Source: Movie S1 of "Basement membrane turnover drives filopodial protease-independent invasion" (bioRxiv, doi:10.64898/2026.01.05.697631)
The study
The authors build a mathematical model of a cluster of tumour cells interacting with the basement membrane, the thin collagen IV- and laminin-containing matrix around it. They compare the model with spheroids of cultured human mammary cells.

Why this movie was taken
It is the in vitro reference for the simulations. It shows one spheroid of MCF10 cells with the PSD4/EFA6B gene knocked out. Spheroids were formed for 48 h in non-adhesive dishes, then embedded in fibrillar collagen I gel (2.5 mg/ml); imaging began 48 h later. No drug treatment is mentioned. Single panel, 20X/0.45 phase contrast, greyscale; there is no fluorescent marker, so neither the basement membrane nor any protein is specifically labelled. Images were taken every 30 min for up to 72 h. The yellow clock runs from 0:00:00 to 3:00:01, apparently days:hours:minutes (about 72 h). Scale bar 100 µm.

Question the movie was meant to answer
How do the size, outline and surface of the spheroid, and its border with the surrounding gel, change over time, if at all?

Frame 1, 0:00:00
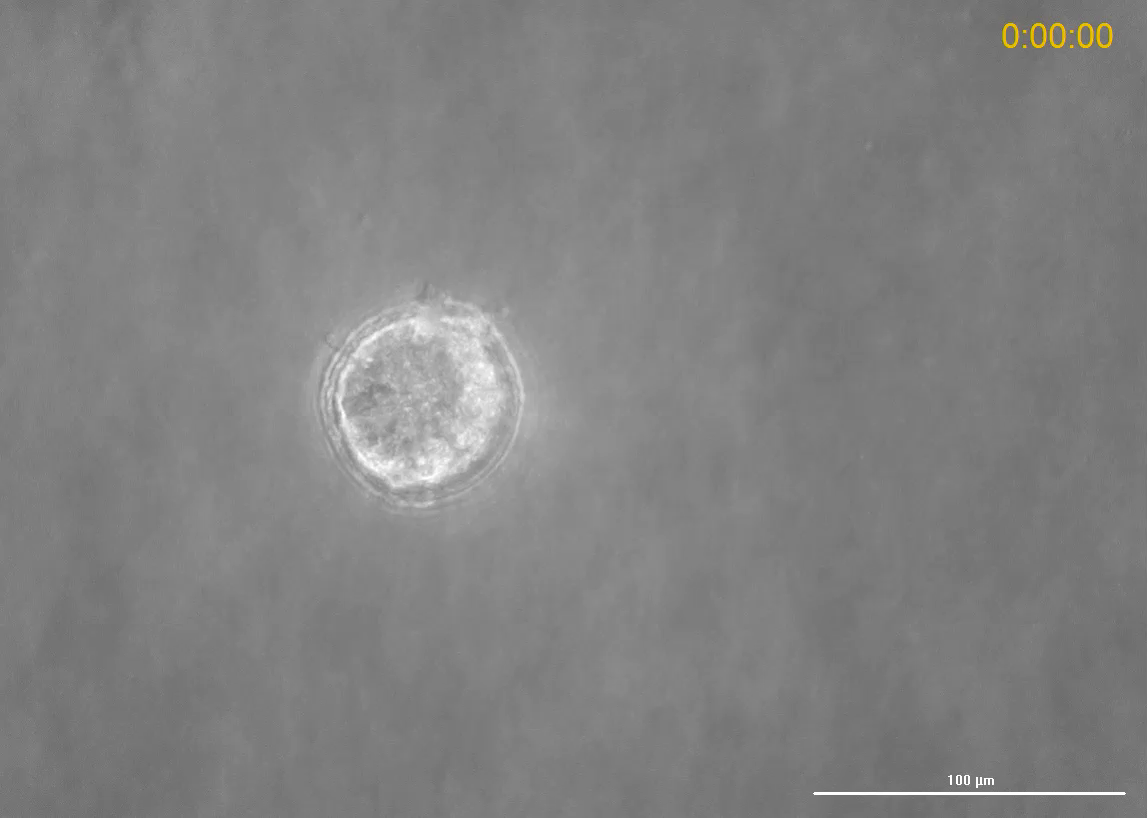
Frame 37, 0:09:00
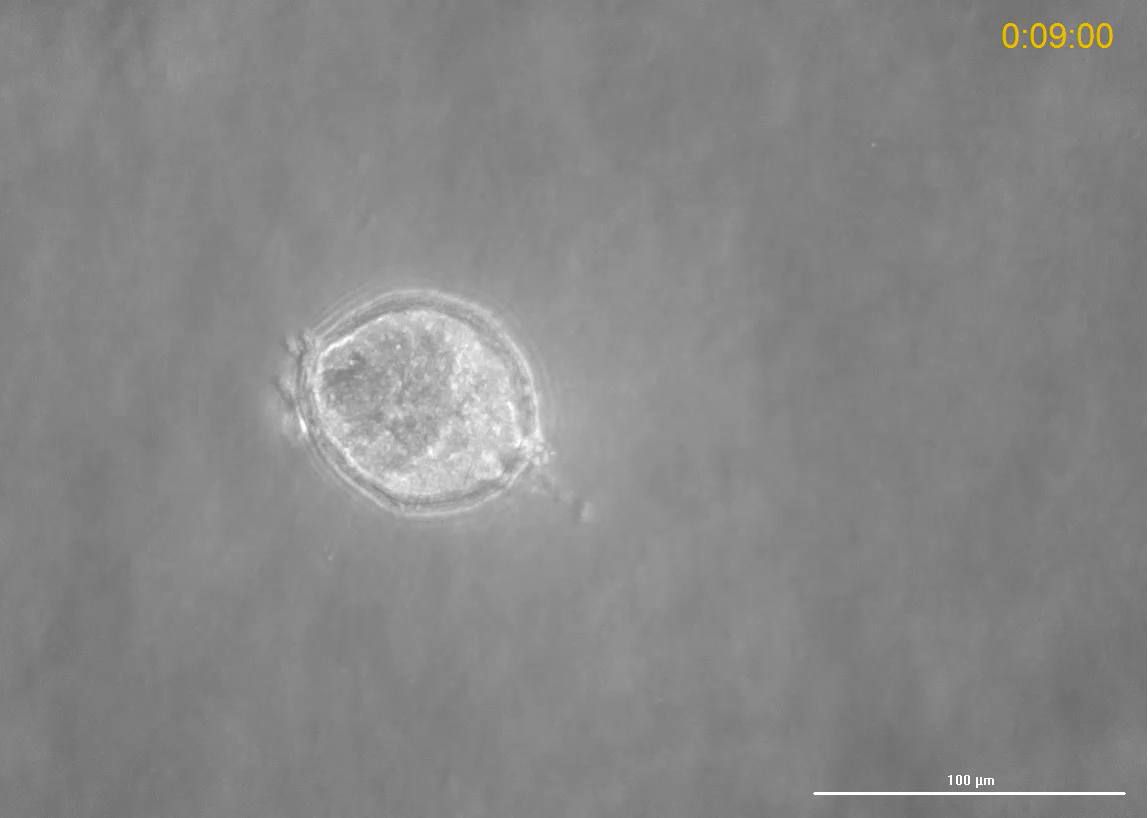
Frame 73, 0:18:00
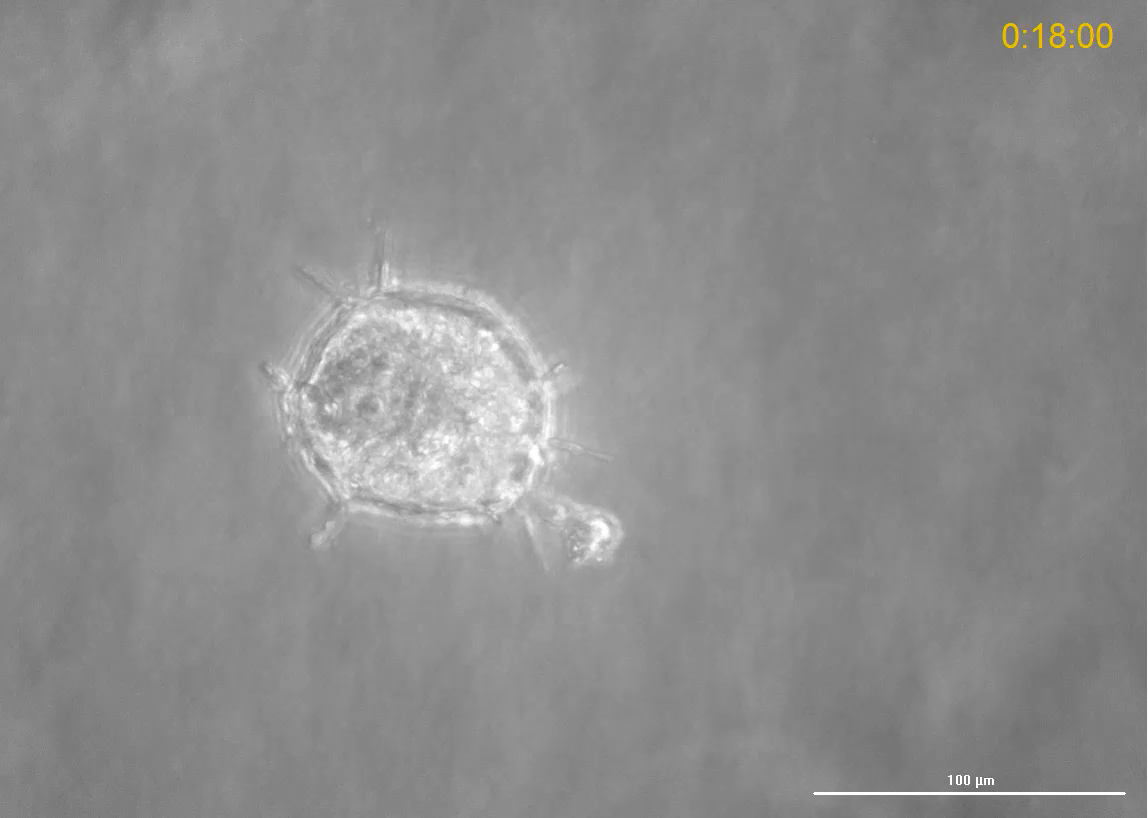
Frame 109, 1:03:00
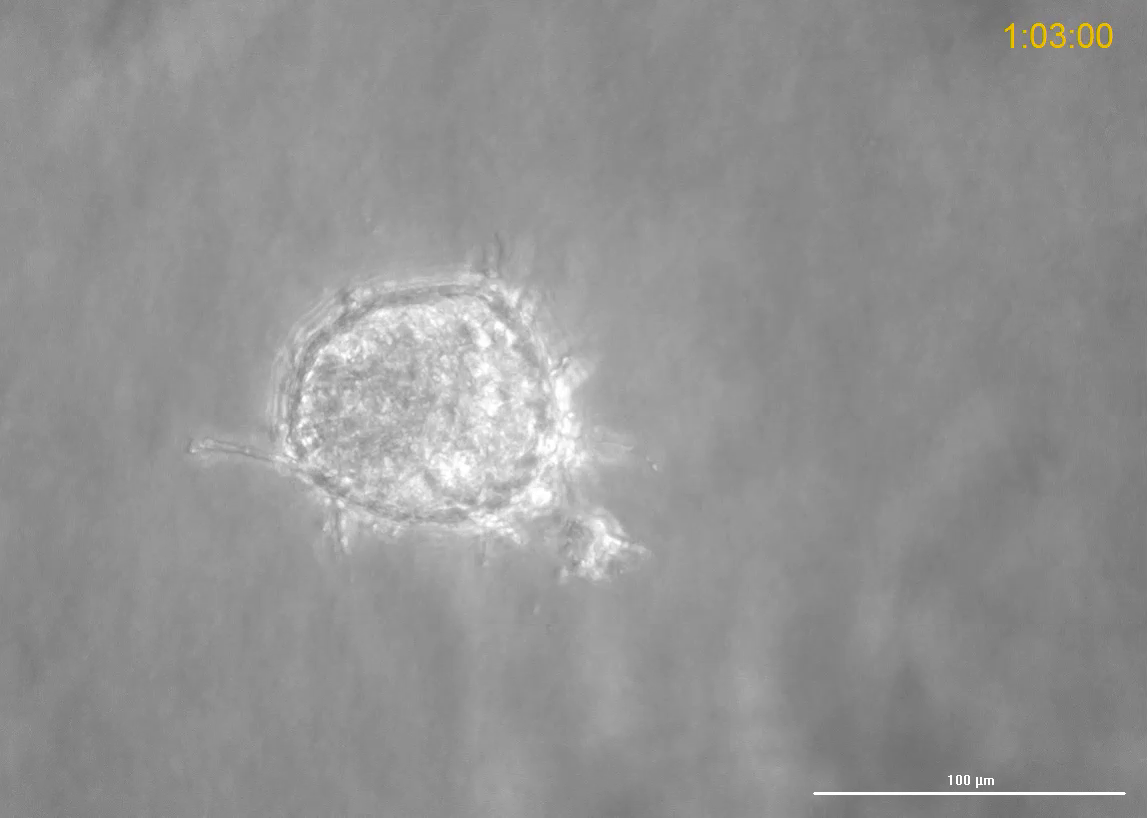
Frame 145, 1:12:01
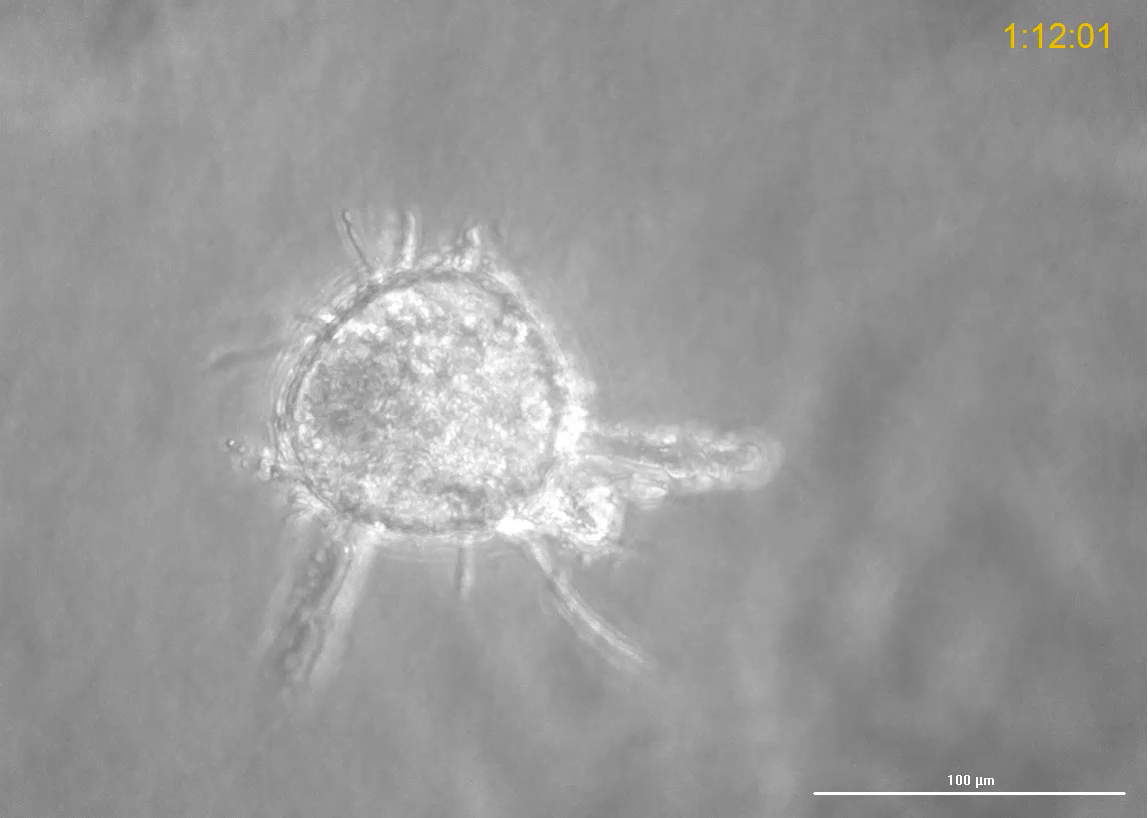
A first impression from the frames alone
The border tents to a point and smooths again within about 2 h, before any breach. Seen: at 6 h rim and cell mass are drawn together into a sharp corner with a small tuft at its apex. By 8 h the same stretch is nearly round again. No strand forms there at that time, unlike the outlet nearby, which stays deformed and opens later. Inference: early in the movie the boundary behaves as an elastic sheet pulled or pushed at one point and then released, so the spheroid may pass from reversible to irreversible deformation. That would be a direct test for a mechanical model of the basement membrane. Rotation carrying the corner out of view is an alternative.

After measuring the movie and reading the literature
Brief corner where a protrusion crosses the rim
In one mammary cell cluster, about six hours into the movie, a short protrusion appears outside the visible edge where the edge forms a corner; within about two hours it is gone and the edge looks round again at the same spot.

Tests that this claim would need and that could not be run come first: there is no membrane or actin label, no 3D stack, no force test and no faster sampling. Whether membrane opened, and why the rim returned, is untested. One event was measured, in one spheroid.

The corner is real, but it does not come before any crossing of the rim. Frames come in identical pairs, so there is one image per half hour. A small tuft emerges at the bottom of the rim at 5.5 h, is largest at 6-6.5 h and has gone by 7.5 h. The signal just outside the rim rises to 25.4 against a background of 1.85 with MAD 0.94, and stays at 90, 89 and 88 degrees while fading. That speaks against rotation in the image plane. Drift was corrected.

Measured against a chord, the corner stands 1.6 µm above its expected height at 6-6.5 h and no longer stands out at 7.5 h (scaled 6% for true bar length). It was already 0.8-1.0 µm high at 4-5 h, before the tuft. The rim beside the apex goes out 1.7 µm and returns 1.3 µm by 7.5 h, 2.0 µm by 8 h, though part of this may be the cluster shifting, and expansion has cancelled it by 9 h. A dent beside it, present by 4 h, fills by 1.5 µm between 6 and 8 h. Smoothing is part return, part filling.

The rim line at the apex falls to 9% of flank strength at 6 h while the tuft lies outside it. Values at 5.5 and 6.5 h are weaker evidence, since the measure also dips to 29% at 8 h without a tuft. The simplest reading is a protrusion that crossed the visible rim and withdrew. A protrusion is outside the lower-right rim by 3.5-4 h, and tufts are present at 0 h. Two other brief corners or tufts were seen by eye, at 1.5 h and 10-10.5 h, and a strand forms about 7 µm away at 10 h. Strands still come and go after 12 h. A single switch from reversible to irreversible deformation is not supported.

In the passages read, the paper does not report this event. Its only figure of the experiment jumps from 0 to 10.5 h, and its model holds the membrane as a fixed barrier. The other movies are simulations, so there is no experimental repeat.

The nearest work opened shows pre-invasive pushing and pulling sites that form and release in MCF10A acini; short protrusions are also known to retract quickly. I score this as a further case of a known kind. What is left is one rim bending by a micron or two and returning.

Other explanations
1. Intact elastic sheet tented and released, no crossing (first reader). For: return of 1.3-2.0 µm in 1.5-2 h; weak line-gap statistics. Against: tuft outside the rim line at the apex; half the smoothing is dent filling. Elastic recoil cannot be told from loss of active cell force at 30-min sampling. About 0.15.
2. One-way passage from reversible to irreversible deformation. Against: protrusions lie outside the rim from the start, and strands still come and go after 12 h: the lower-left strand at about 17.5 h is gone by 25 h, a thin bottom strand at 35-37 h is absent at 41 h (retraction or loss of focus not shown). Corner relaxation before versus after 12 h could not be measured. About 0.05.
3. Rotation. In-plane: against, fixed apex angle, about 0.03. Out-of-plane or focus change: about 0.1, though the neighbouring rim stays sharp.
4. Drift, codec or duplicated frames. Drift is at most about 3 px over 6-9 h and corrected; pairs are exact duplicates. About 0.01.
5. A dividing or bulging cell pushing the rim. For: cell mass fills the corner, and the stretch was already slightly raised at 4-5 h. Against: thin tuft at the apex. About 0.1. Rivals may co-occur.

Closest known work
Nearest: PMC8070162 (opened by keyword): MCF10A acini with their own basement membrane; pre-invasive pushing and pulling sites 'transiently formed and released', thin filopodia crossing an intact collagen IV mesh before breakdown. Same: cell family, stage, transient local loading. Differs: EGF or stiffness trigger, flat substrate, substrate displacement rather than rim outline. Left as new: only the visible outline of the rim bending and returning in one EFA6B-knockout spheroid in collagen.
PMC8394122 (opened): MCF10A acini, membrane-piercing microspikes, fast retraction of short protrusions.
PMC10605924 (opened): MDA-MB-231BO spheroids in collagen, protrusions through the membrane that extend and retract at about 21-25 µm/h; longer.
PMC9498339 (opened): membrane holes expand over time; my keyword search found no closing.
PMC8044243 (opened): same knockout, collective invasion in collagen; rim bending not mentioned in passages read.
PMC9523704 (opened): protrusion forces in membrane-like matrix; nothing on this event in passages read.
PMC6175826 (abstract opening only): plastic matrices deform irreversibly.

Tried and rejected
First polar unwrap had a wrong centre, discarded. First full-rim trace jumped between inner and outer lines; its curvature map and radii are not used. A turning-angle fit did not follow the corner stably: at 92 deg it gave 23 deg of turn at 5 h and only 7-13 deg at 5.5-6.5 h, because the trace steps at the gap in the line; this test did not support the corner and was replaced by the chord height. One script crashed, rerun. The left side (150-240 deg) fails where fringes and protrusions overlap, so mean and left-side radii are not used and corners there were not counted. Corner relaxation before versus after 12 h was not measured: later rims carry too many protrusions. Searches for reversible breaching or resealing gave no closer paper.

